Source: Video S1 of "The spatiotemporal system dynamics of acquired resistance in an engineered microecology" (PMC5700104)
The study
The authors build two non-motile E. coli strains and film how they grow together on agar plates. The "killer" strain (NB003) constitutively makes the diffusible quorum-sensing molecule AHL. The "prey" strain (DZ10) carries a circuit in which AHL bound to LuxR switches on a lysis protein (E); arabinose and IPTG induce LuxR.

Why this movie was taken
It is the main two-strain experiment with both inducers present (0.5% arabinose, 2 mM IPTG). Prey was spread evenly over a rich LB plate and dried, then 7 µl of killer was dotted at the centre (prey to killer 1:1 by OD in most cases). The plate was scanned on a flatbed scanner at 37 °C, one frame per hour; the printed clock runs 0 to 58 hr. Left: the scan. Right: the same scan plus a red overlay estimating the recent rate of brightness change (absolute value, so increase or decrease, smoothed over about 5 hr). Red is not fluorescence. The standard plate is 8.5 cm across; no scale bar. The coloured strips at the edges are not explained.

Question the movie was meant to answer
How does growth on the plate change over time and with distance from the central killer dot when both inducers are present?

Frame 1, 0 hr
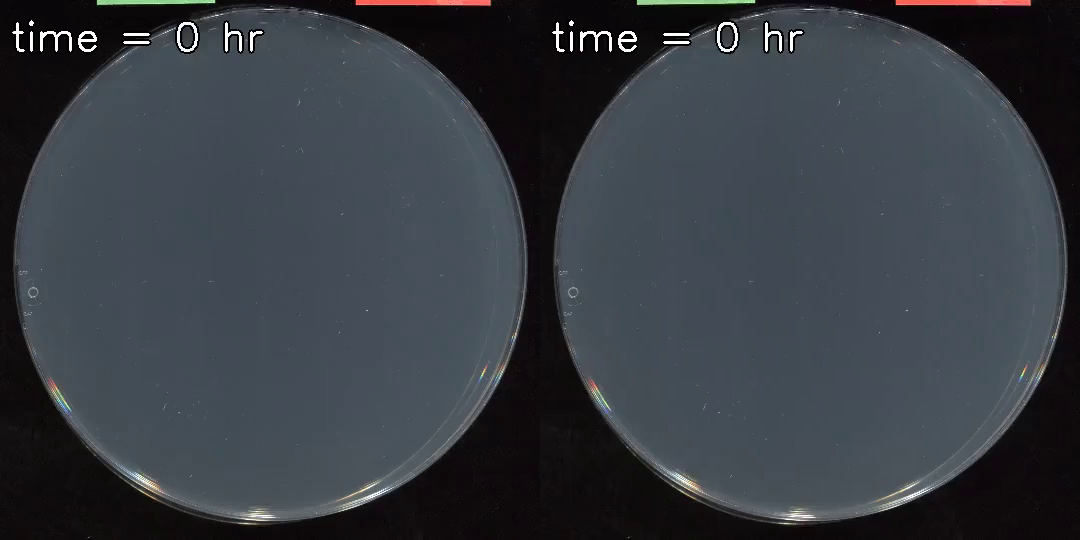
Two non-motile *E. coli* strains share this nutrient agar, linked by a one-way chemical signal. Killer cells at the centre make AHL constitutively, and it should spread through the agar as a gradient that is highest near the dot. Prey cells, spread everywhere, make LuxR because arabinose and IPTG are present; AHL-bound LuxR then switches on protein E. In other work, E from phage φX174 blocks cell-wall precursor synthesis, so growing cells burst. Neither strain can swim, so any pattern must come from local growth, death and diffusion. A small molecule like AHL probably needs many hours to cover a centimetre of agar, while well-fed *E. coli* at 37 °C can double in under an hour. The experiment therefore sets prey growth against the arrival of a lethal signal, while both strains draw on the same nutrients.

At 0 hr, both populations are still too sparse to scatter detectable light: the agar is uniformly clear, with neither a prey lawn nor the killer dot distinguishable. The rate overlay is empty, as expected before any growth history exists. The plate is thus optically blank but already seeded, and AHL has probably barely begun to accumulate. Turbidity will report cell mass, but it cannot separate killer from prey or living cells from dead ones.

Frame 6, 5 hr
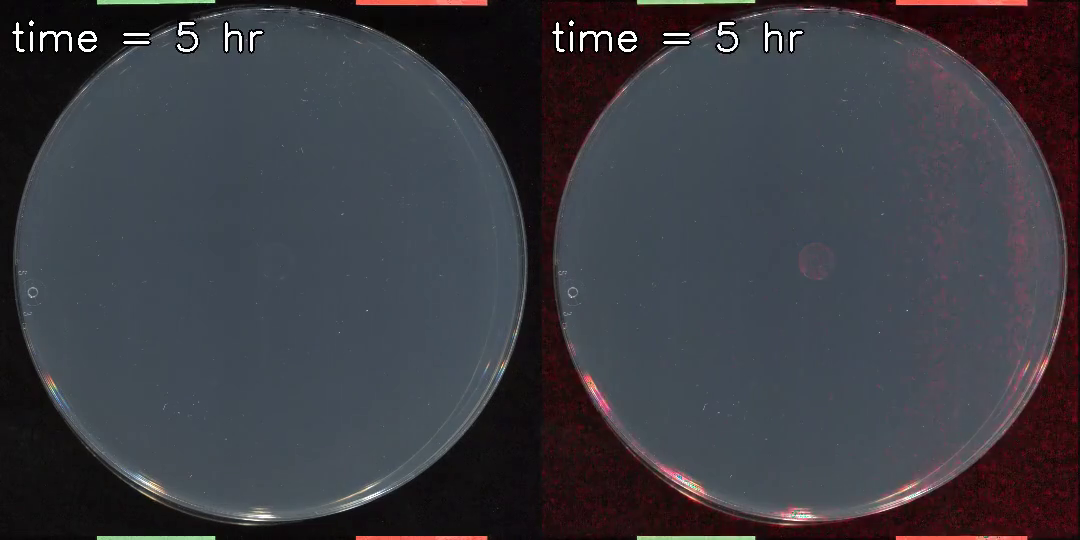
The killer population in the dot is the first to reach visible density. By 5 hr a faint disc about 6 mm across, sized like the footprint of the dried drop, appears at the centre of the scan and in the rate overlay, where the agar was clear at 0 hr. The change there is most likely growth, since the disc is slightly more turbid than before. The dot probably leads because its cells were deposited more densely per area than the spread prey; a tenfold head start is only three to four doublings. Some prey were also seeded beneath it, so the disc need not be pure killer.

The prey elsewhere are probably dividing but still too sparse to scatter detectable light, so their clear agar says nothing yet about lysis. The overlay's vertical bands toward one side probably reflect scanner variation, because similar signal lies outside the dish. AHL output should now be climbing with killer number, while its gradient probably remains short.

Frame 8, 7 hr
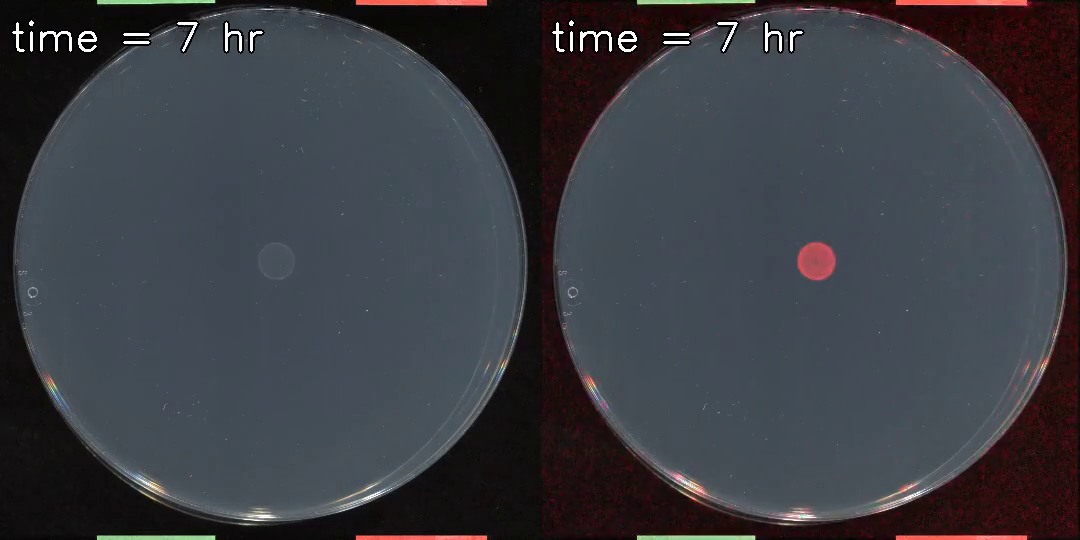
The killer dot is now in rapid growth. Between 5 and 7 hr its disc becomes clearly turbid in the scan, and the rate signal rises each hour until it fills the whole footprint. Because brightness went up, this is net gain in cell mass. The disc stays about 6 mm across, so the non-motile cells are thickening the layer where they were deposited rather than spreading. The rim is slightly more turbid and changing a little faster than the middle, perhaps because drying left more cells there or because edge cells draw nutrients from unoccupied agar.

The prey still form no detectable lawn, close to the dot or far from it, so neither growth nor lysis can be judged yet. The bands seen at 5 hr have faded without leaving turbidity, which supports scanner variation. With more producers, AHL output is probably rising steeply, and the signal is probably entering agar where prey remain sparse.

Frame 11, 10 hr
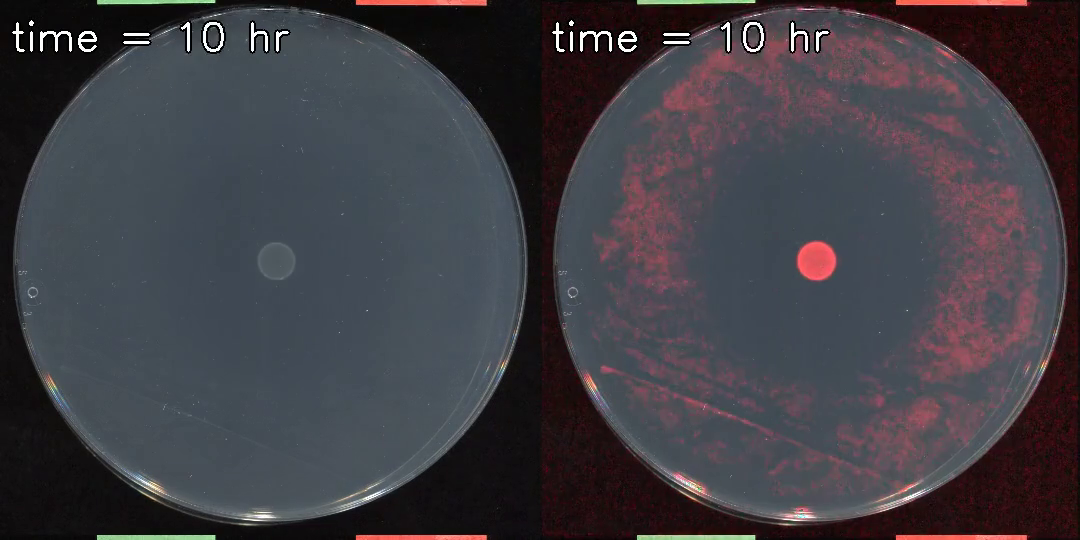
The prey have now split by distance from the killer. Beyond about 2 cm from the centre, they reach detectable density: patchy change appears around 8 hr and strengthens into a broad ring by 10 hr, as the outer agar turns slightly hazier, so this is net growth. Streaks and gaps in the ring probably record uneven spreading of prey. Cells against the wall start about an hour later but are gaining fast by 10 hr.

Inside that radius, the prey show no detectable gain. No lawn formed there first, so they were probably held back while sparse, with AHL–LuxR switching on E and growing cells bursting about as fast as they divided. In the paper's other plates with both inducers, AHL dotted without killer leaves a similar empty zone (Video S2), whereas prey without killer or AHL fill the centre (Video S3). That makes AHL a much better explanation than nutrient use by a 6 mm dot. Reaching 2 cm within 10 hr implies that prey respond to the dilute leading tail of the AHL gradient.

The killer dot keeps thickening with almost no spread, probably sustaining the AHL source.

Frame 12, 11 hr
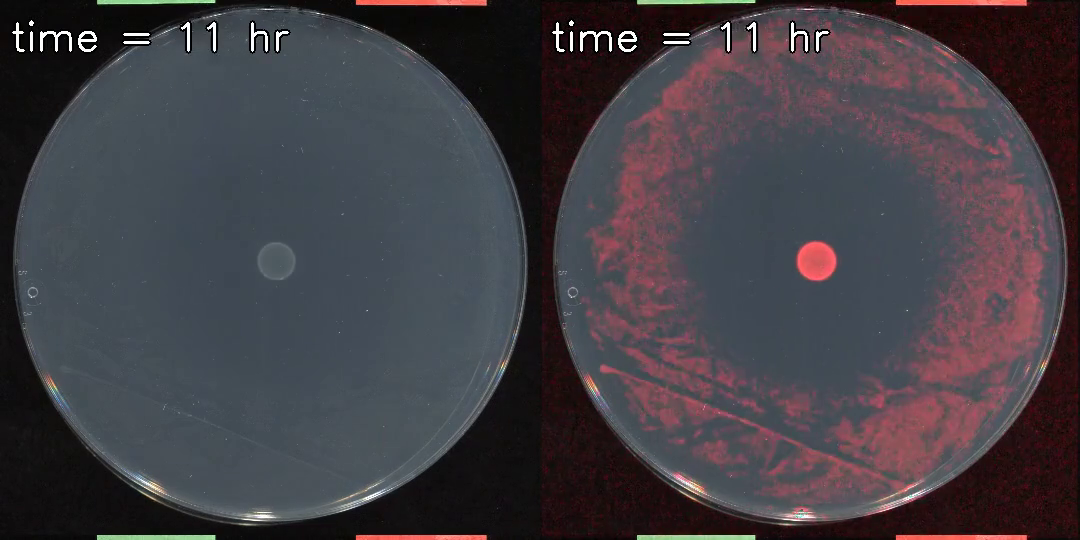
The outer prey are still thickening their lawn, but growth is already ending on the side facing the killer. Over this hour the haze beyond 2.4 cm rises only about half as fast as in the hour before, and within about 2 cm of the killer it does not rise. The rate ring looks denser and more continuous than that because it averages several past hours. Since the prey cannot swim, the ring probably extends toward the wall as sparsely seeded patches divide past the detection limit, not as cells move. The streaks and gaps persist, which fits uneven seeding.

The inner edge barely moves and is graded, with the thinnest haze near 2 cm and more farther out. This suits a falling AHL dose, with lysis cancelling division near the killer and only slowing net growth farther out. If the inner prey were merely late, the edge should creep inward; instead the prey at the margin have stopped first.

The killer dot stays highly active without spreading, so AHL production probably continues.

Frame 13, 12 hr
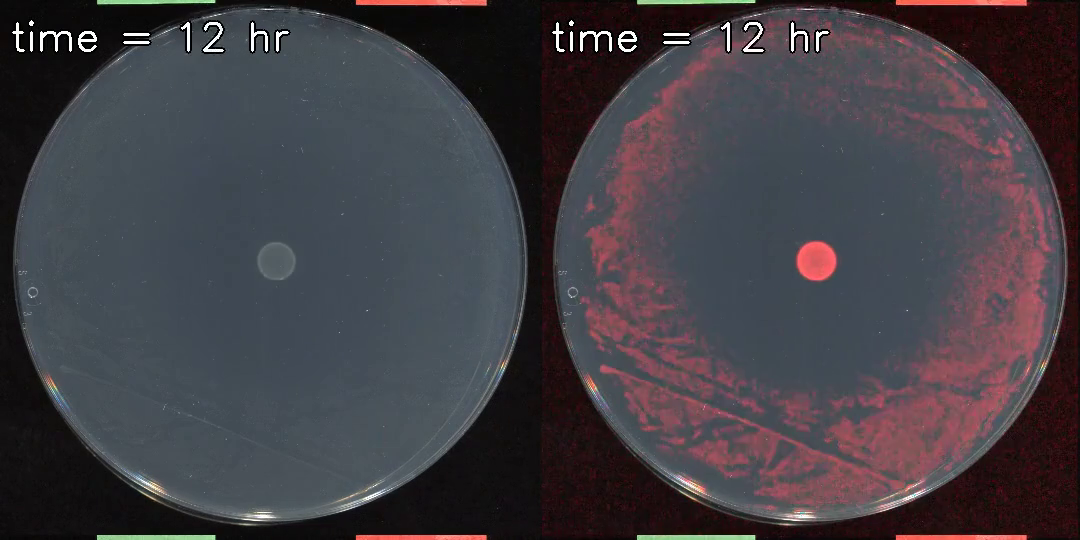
The prey have stopped gaining visible mass across nearly the whole lawn, and only cells nearest the wall are still thickening. Over this hour the haze is flat from the inner margin to within a few millimetres of the wall, where it still rises. The broad rate ring is therefore mostly a memory of earlier growth, and its thinning along the inner margin marks where prey stopped first. The inner edge has not crept toward the killer, which weakens the idea that the inner prey are merely late.

AHL probably explains why the lawn is thinner and stopped sooner near the killer: with both inducers but no killer or AHL (Video S3), prey make an even lawn from centre to wall. That lawn also stops after about four to six hours of visible growth, however, so induced prey carry some limit that needs no AHL. Basal expression of E or the burden of making LuxR are candidates; in another gene E circuit, leaky E was proposed to lyse dense cultures without working LuxR (PMC2912849). The haze shows no clear loss, so growth is stalling rather than clearing.

The killer dot keeps nearly the same footprint and is still gaining mass, so it probably still feeds the AHL gradient.

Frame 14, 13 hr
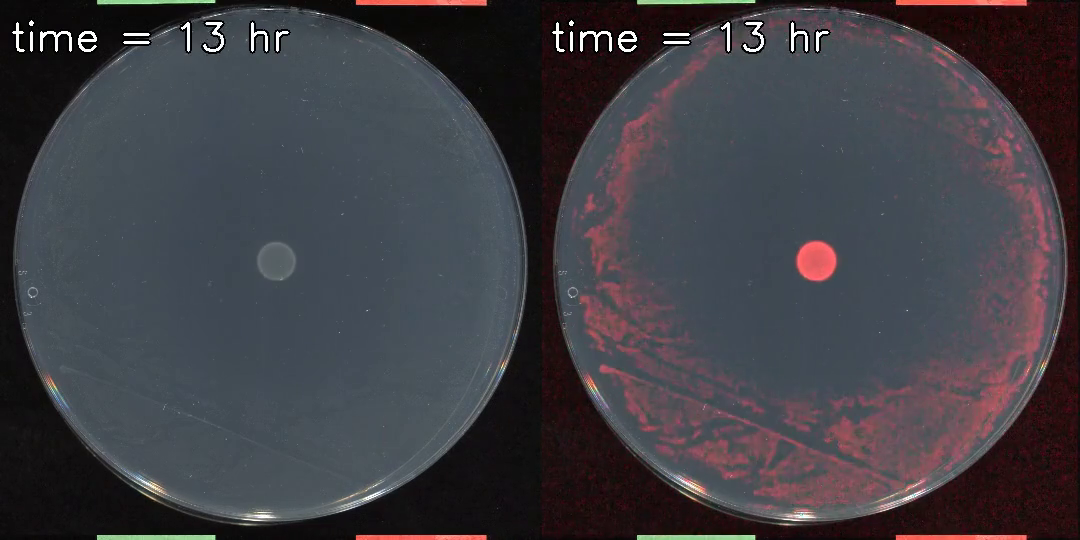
The prey lawn is now at rest except for a narrow fringe against the wall. The haze has barely changed since 11 to 12 hr across most of the plate, while the outermost few millimetres still gain slightly. In this hour the rate signal leaves several millimetres of the inner margin on the flanks and most of the upper sector. Because that signal averages past hours, this is a delayed record of growth that had already ended, not a killing front crossing the lawn in an hour. The haze shows no obvious clearing, so prey have stopped gaining mass rather than visibly dissolved.

The prey stopped from the inside out, at about 9 to 10 hr near the 2 cm margin and 12 to 13 hr near the wall. AHL-driven lysis cancelling division probably explains why the inner lawn stopped earlier and thinner. It is not the whole cause, since induced prey without killer or AHL also stall, with those at the wall about two hours late after a slightly later start (Video S3).

The killer dot remains highly active within nearly the same footprint, still thickening and probably adding AHL.

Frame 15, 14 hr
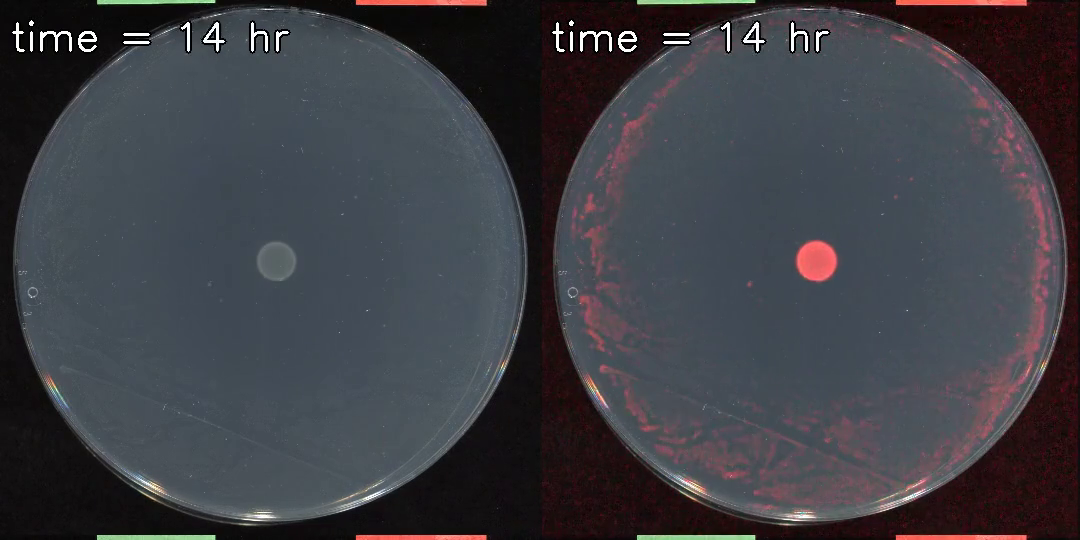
Rare prey inside the suppressed zone are beginning to found colonies while the lawn stays stalled. A few spots under 1 mm wide show change about 1 to 2 cm from the killer. The clearest pair, about 1.2 cm away, grew from faint marks at 12 to 13 hr and keep brightening, so they are multiplying cells rather than debris. They could be prey with a broken lysis circuit, which strong selection by AHL would favour, but contaminants are possible.

The lawn's haze does not change over this hour. Its rate signal thins to a broken band near the wall and to dim patches in the lower sector, mostly tracing growth that ended one to three hours earlier. A quiet gap between two lower patches therefore need not mean that prey stopped there in a new order; uneven seeding and a weak signal falling below detection probably produce it. AHL near the killer and an AHL-independent limit on induced prey remain the likely causes of the stall.

The killer dot becomes more turbid within nearly the same footprint, so it is still gaining mass.

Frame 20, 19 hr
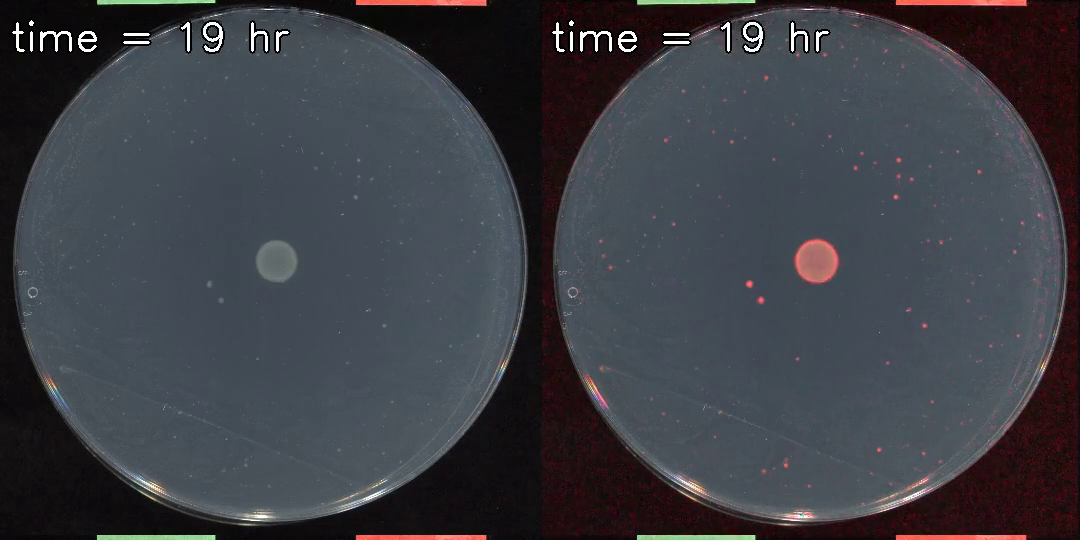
The prey lawn has stopped gaining mass while scattered cells escape to found colonies. The haze has been steady since about 13 hr, and the last lawn rate signal fades to traces near the wall by about 17 hr, without obvious clearing. Meanwhile, the early spots about 1.2 cm from the killer grow to roughly 1 mm, and dozens more appear, including within the stalled lawn.

Continued colony growth there shows that nutrients still support some cells, so general exhaustion is unlikely. AHL-driven lysis cannot be the whole restraint on the outer lawn either, because induced prey with no killer or AHL also stall and later produce colonies (Video S3). The induced circuit probably restrains prey by itself, through basal E or the burden of LuxR, and AHL deepens that restraint toward the killer. The colonies are probably mutants freed from the circuit; in another engineered lysis strain, prolonged induction selected mutants that no longer lyse (PMC11411163). They are more numerous farther out, perhaps because more divisions there produced more mutants. Contamination is less likely for so many, but remains untested.

The killer colony slows in its middle while its rim stays active and advances slightly, probably because edge cells reach fresher agar.

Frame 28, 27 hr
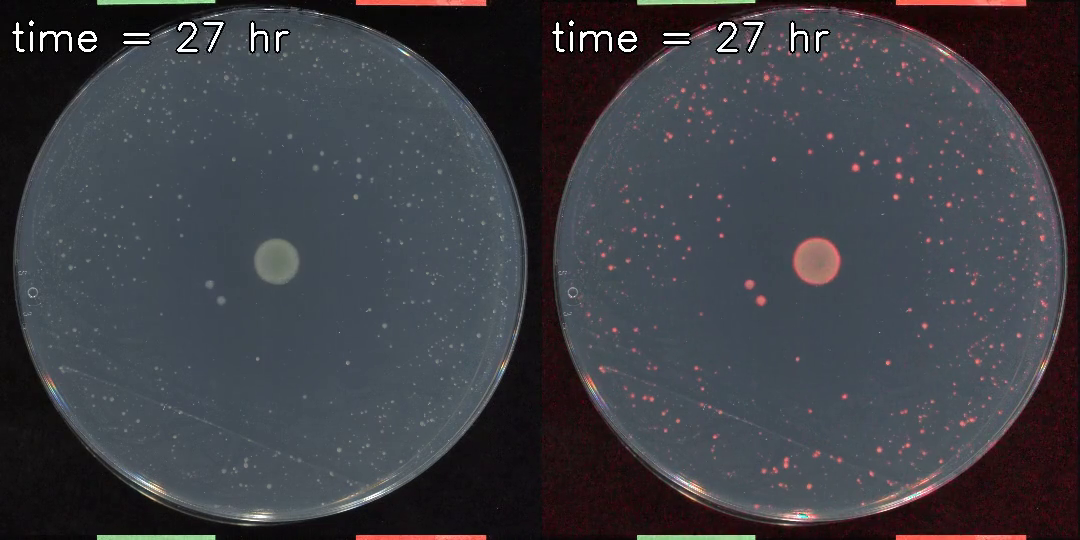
Escape is now changing the prey population more than the lawn is. Between 19 and 27 hr, about a hundred colonies become roughly five hundred, appearing steadily rather than in one burst. The lawn between them keeps its haze without broad regrowth, so the restraint on ordinary prey has probably not lifted; that would revive neighbours together, not as isolated clones. Late arrivals could be slow early mutants, or new ones arising in the stalled lawn.

Colonies crowd beyond about 2 cm from the killer, matching the zone where prey grew before stalling. In the induced plate without killer or AHL, colonies are spread almost evenly from centre to wall (Video S3), so escape itself does not require AHL. What AHL probably does is thin out escape near the killer, by allowing fewer divisions or by killing clones whose circuit is only partly broken. The two colonies about 1.2 cm from the killer enlarge despite probably high AHL, suggesting strong resistance, and have few competitors.

The killer colony widens by roughly half a millimetre, its rim still the most active part, as edge cells divide onto fresher agar.

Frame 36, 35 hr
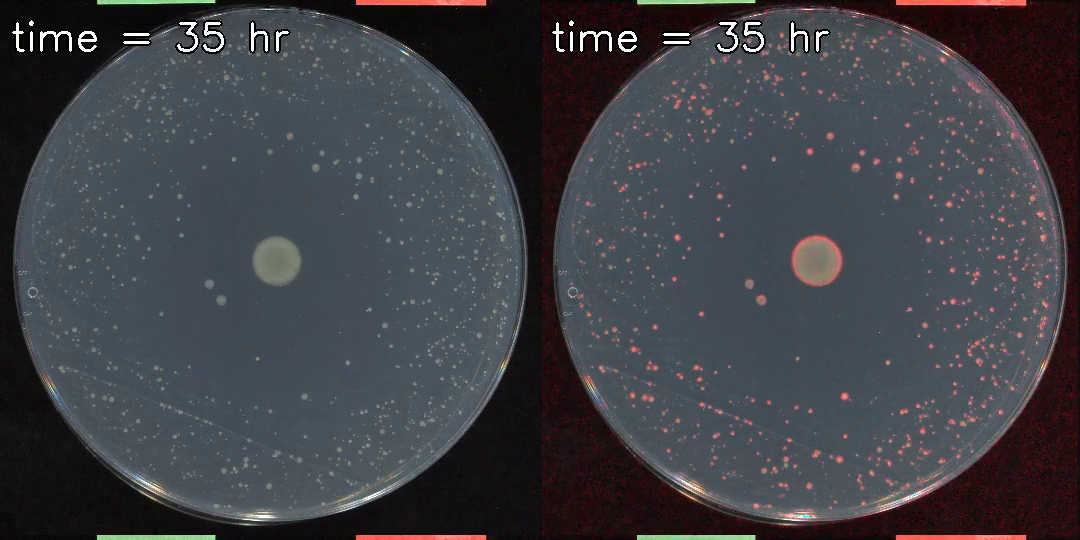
The escaped prey are passing from founding new colonies to enlarging those they have, while the oldest slow. Resistant colonies still gain mass in the outer prey zone, but most newcomers are visible by about 32 hr. Large, early colonies quiet first: their rate signal falls by about a third from 31 to 35 hr, whereas later ones hold steady. The isolated pair about 1.2 cm from the killer barely widens, by about 0.2 mm over the interval, while its activity retreats to thin rims. Because this pair has few neighbours, crowding is not needed to explain its slowdown. Cells in thick colonies may exhaust local nutrients or oxygen, although turbidity also underreports added mass once a colony is dense.

Inside about 2 cm, prey remain almost absent; few resistant cells were probably founded there, and the rest are probably still being killed or already dead. Between colonies, the outer lawn keeps its haze without general regrowth, so ordinary prey probably remain limited by their induced circuit, with AHL adding to it.

The killer colony widens by roughly another half millimetre. Its middle is much quieter, leaving most growth to rim cells on fresher agar.

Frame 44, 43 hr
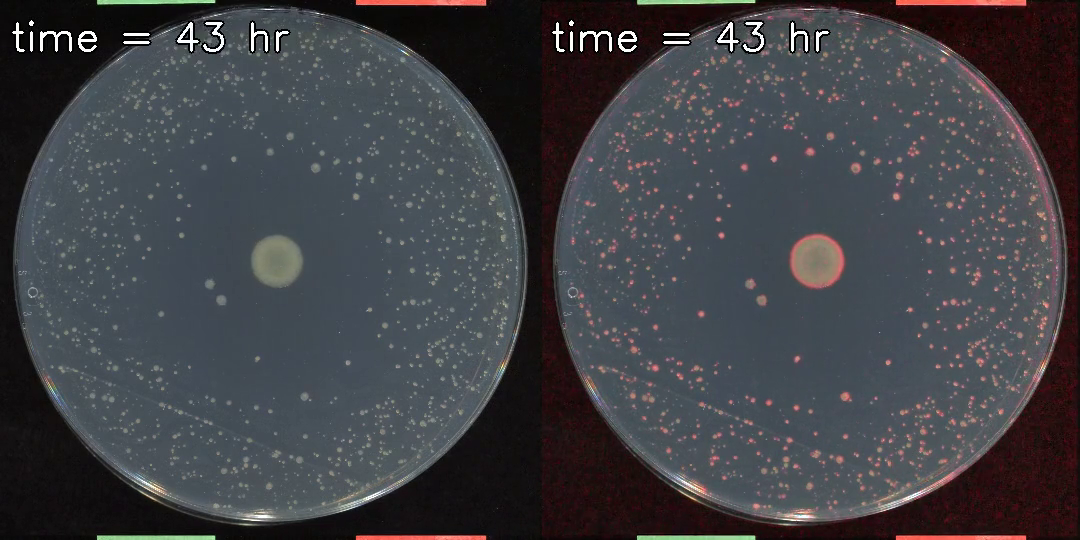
Growth of the resistant prey now depends on neighbours as well as age, more than on new escape. From 35 to 43 hr few new colonies appear, and existing ones enlarge. Crowded outer colonies hold their activity until about 40 hr and then begin to slow, while late-formed colonies bordering or inside the suppressed zone become more active. Late-formed colonies thus differ by place, so shared depletion of nutrients probably matters beyond age alone. A small colony about 1.6 cm from the killer widens from about 0.8 to 1.1 mm, so agar there still feeds growth. The older pair at 1.2 cm stays nearly quiet until about 41 hr; by 43 hr its rims begin to stir and one colony is slightly scalloped.

The suppressed zone is still almost empty, so sensitive prey there are probably dead or still controlled by AHL. The outer lawn has not broadly regrown, consistent with a lasting limit on induced prey. A strengthening signal along one stretch of wall could be late lawn growth, but drying agar could also cause it.

The killer colony widens by roughly another half millimetre as rim cells divide onto fresher agar.

